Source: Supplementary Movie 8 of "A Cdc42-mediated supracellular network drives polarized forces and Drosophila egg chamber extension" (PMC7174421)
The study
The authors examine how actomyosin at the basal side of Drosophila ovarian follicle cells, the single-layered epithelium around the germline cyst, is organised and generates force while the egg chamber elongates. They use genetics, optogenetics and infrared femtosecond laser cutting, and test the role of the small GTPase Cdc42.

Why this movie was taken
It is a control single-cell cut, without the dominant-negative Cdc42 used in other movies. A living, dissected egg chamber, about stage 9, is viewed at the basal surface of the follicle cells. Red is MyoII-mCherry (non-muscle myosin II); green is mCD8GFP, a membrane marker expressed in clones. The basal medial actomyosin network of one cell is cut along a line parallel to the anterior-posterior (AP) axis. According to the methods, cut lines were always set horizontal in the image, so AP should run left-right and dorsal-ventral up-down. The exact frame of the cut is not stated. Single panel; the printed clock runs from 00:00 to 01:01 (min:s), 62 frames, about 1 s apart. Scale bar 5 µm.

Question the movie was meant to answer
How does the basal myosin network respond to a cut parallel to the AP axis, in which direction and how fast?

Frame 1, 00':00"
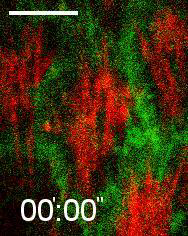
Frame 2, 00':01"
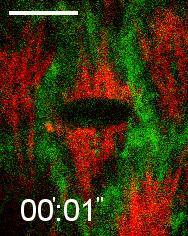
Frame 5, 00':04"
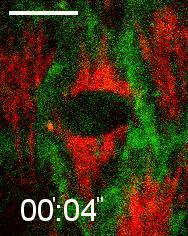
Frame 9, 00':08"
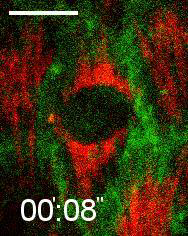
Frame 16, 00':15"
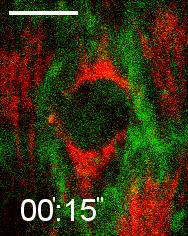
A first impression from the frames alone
The arms of both stumps end at two double-labelled spots, probably present before the cut. The notes treat the bright punctum and the faint spot at the opposite arm's tip separately. Seen together, both carry MyoII-mCherry with some mCD8GFP overlap. They lie about 2 µm apart along the same flank, and each marks the end of one stump's arm. The bright punctum is clear at 0 s, and a faint mixed-signal speck is already near the second position. The second spot stays nearly fixed from about 15 s to at least 41 s, even after its arm pulls away. This suggests (inference) discrete membrane-linked sites that hold the network laterally and set where arms form, rather than arms being random leftovers. Adhesions, filopodial contacts and membrane folds are all possible.

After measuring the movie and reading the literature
Two pre-existing spots, only one stays fixed
In the one cut fly follicle cell studied, two small spots carrying both labels were present before the laser cut, and one stayed put while a cut arm pulled away, but the brighter one suddenly moved while the nearby membrane and arm did not follow it, so they do not behave as a matched pair of fixed anchors.

This rests on one cell, one cut and one frame before the cut. The marker tests that would show load-bearing or identity cannot be run on these movies, and the right-hand arm ends are hidden by bright membrane.

When the basal myosin network is cut, two stumps recoil and leave thin arms along the left flank. The first reader saw a double-labelled spot at the end of each arm and proposed two pre-existing lateral anchors.

Both spots are real and predate the cut. The bright one is obvious at time zero. The faint one, at a site fixed from later frames, is the second strongest two-colour peak on the flank in frame 1, though the base of the lower arm scores nearly as high (2.05 against 1.71). It is found again in 95% of single frames up to frame 42. Bleed-through does not explain the green.

The spots then behave differently. The faint one stays within about 0.3 µm for the whole minute. Its arm stays joined to the stump for about 20 s, then separates and leaves a short streak. The bright one jumps 0.62 µm toward the opening between frames 6 and 8, drifts back, and moves up again at the end. These are the four largest of its 61 steps. Both colours move, while nearby membranes shift by 0.2 pixel or less and the arm does not follow, although the arm is a weak ruler in that direction. So the spot is not a fixed end of the arm. The spacing is 2.7 µm before the cut and about 2 µm only after the jump.

Of four other cut movies opened, none shows such a pair, but this is thin evidence: two have no comparable arms and two are coarser. In Movie 11 one similar punctum moves with the recoil at first and is then outrun by the stump. Movie 13's isolated puncta are mostly red only and match poorly.

The source shows the bright spot in Fig. 6a, just before its jump, without comment. More important, Fig. 7g-i and the text already report filopodia that hold, retract or release after fibres are cut, and call them mechanical anchors. The bright spot could be a released filopodial contact; I saw no green stalk. Integrin and talin at fibre ends are known in these cells.

I judge that a mobile body and a separate, nearly fixed membrane feature share one flank. Their identities are inferred. What is left as new is small: one possible holding point on the side of one cell.

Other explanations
1. Filopodial tip or contact released by the cut (spot 1), about 22%. For: the source paper shows filopodia next to severed fibres mostly recoil within 1 min (n = 31 juxtaposed, 18 control) and a stretched filopodium anchored and later released (Fig. 7g-i). Against: no green stalk seen; spot 1 drifts back and moves up again at frames 60-62.
2. Matched pair of fixed lateral anchors that set where arms form (first reader), about 10%. For: both predate the cut and lie near arms. Against: 1 of 2 is not fixed; 0 of 4 other cut movies show a pair; right-hand arms untestable.
3. Spot 2 is chance overlap or network remnant, about 5%. For: weak green, a 1.71 maximum at the arm base, small late x drift. Against: single-frame detection.
4. Laser debris, crosstalk or drift, about 3%. Against: present in frame 1; green does not follow red; membranes shift 0.2 px or less.

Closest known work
PMC7174421 (source, opened): nearest. Same tissue and cut; filopodia act as anchors that hold, retract or release after cutting (Fig. 7g-i). Left as new: a nearly fixed two-colour site on the AP flank beside a cut arm, in one cell.
PMC5399299 (opened, passages): integrin and talin at both DV ends of basal myosin fibres; punctate basal E-cadherin with no direct link to stress fibres observed. Differs: no cut, not flank sites.
PMC7263567 (opened, passages): integrin at ends of stress fibres and whip-like structures; fibres collapse without it. Differs: genetic loss; cell-bond cuts.
PMC6424563 (not opened): medial-apical ablation in Xenopus.

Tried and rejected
Rejected: crosstalk, drift and laser debris; duplicated frames (uniform differences).
Failed or weak tests: the automatic two-colour count in Movies 8-10 gave many membrane peaks; the off-network puncta count in Movies 11 and 13 was dominated by ordinary network and its Movie 11 list was cut at 25 entries, so it gives no rate; vertical matching of the arm barely separates 0 from -8 px; a 20-px search for spot 2 slid to the stump edge, replaced by a small window and then free tracking. Right-hand arm ends not testable. Searches on myosin/membrane puncta found nothing on this cell type.
Corrected from my first version: Movie 13 puncta are mostly red only; spot spacing is 2.67 µm before the cut; spot 2 range is 0.3 µm in free tracking, not 0.14; Fig. 7 had not been opened.

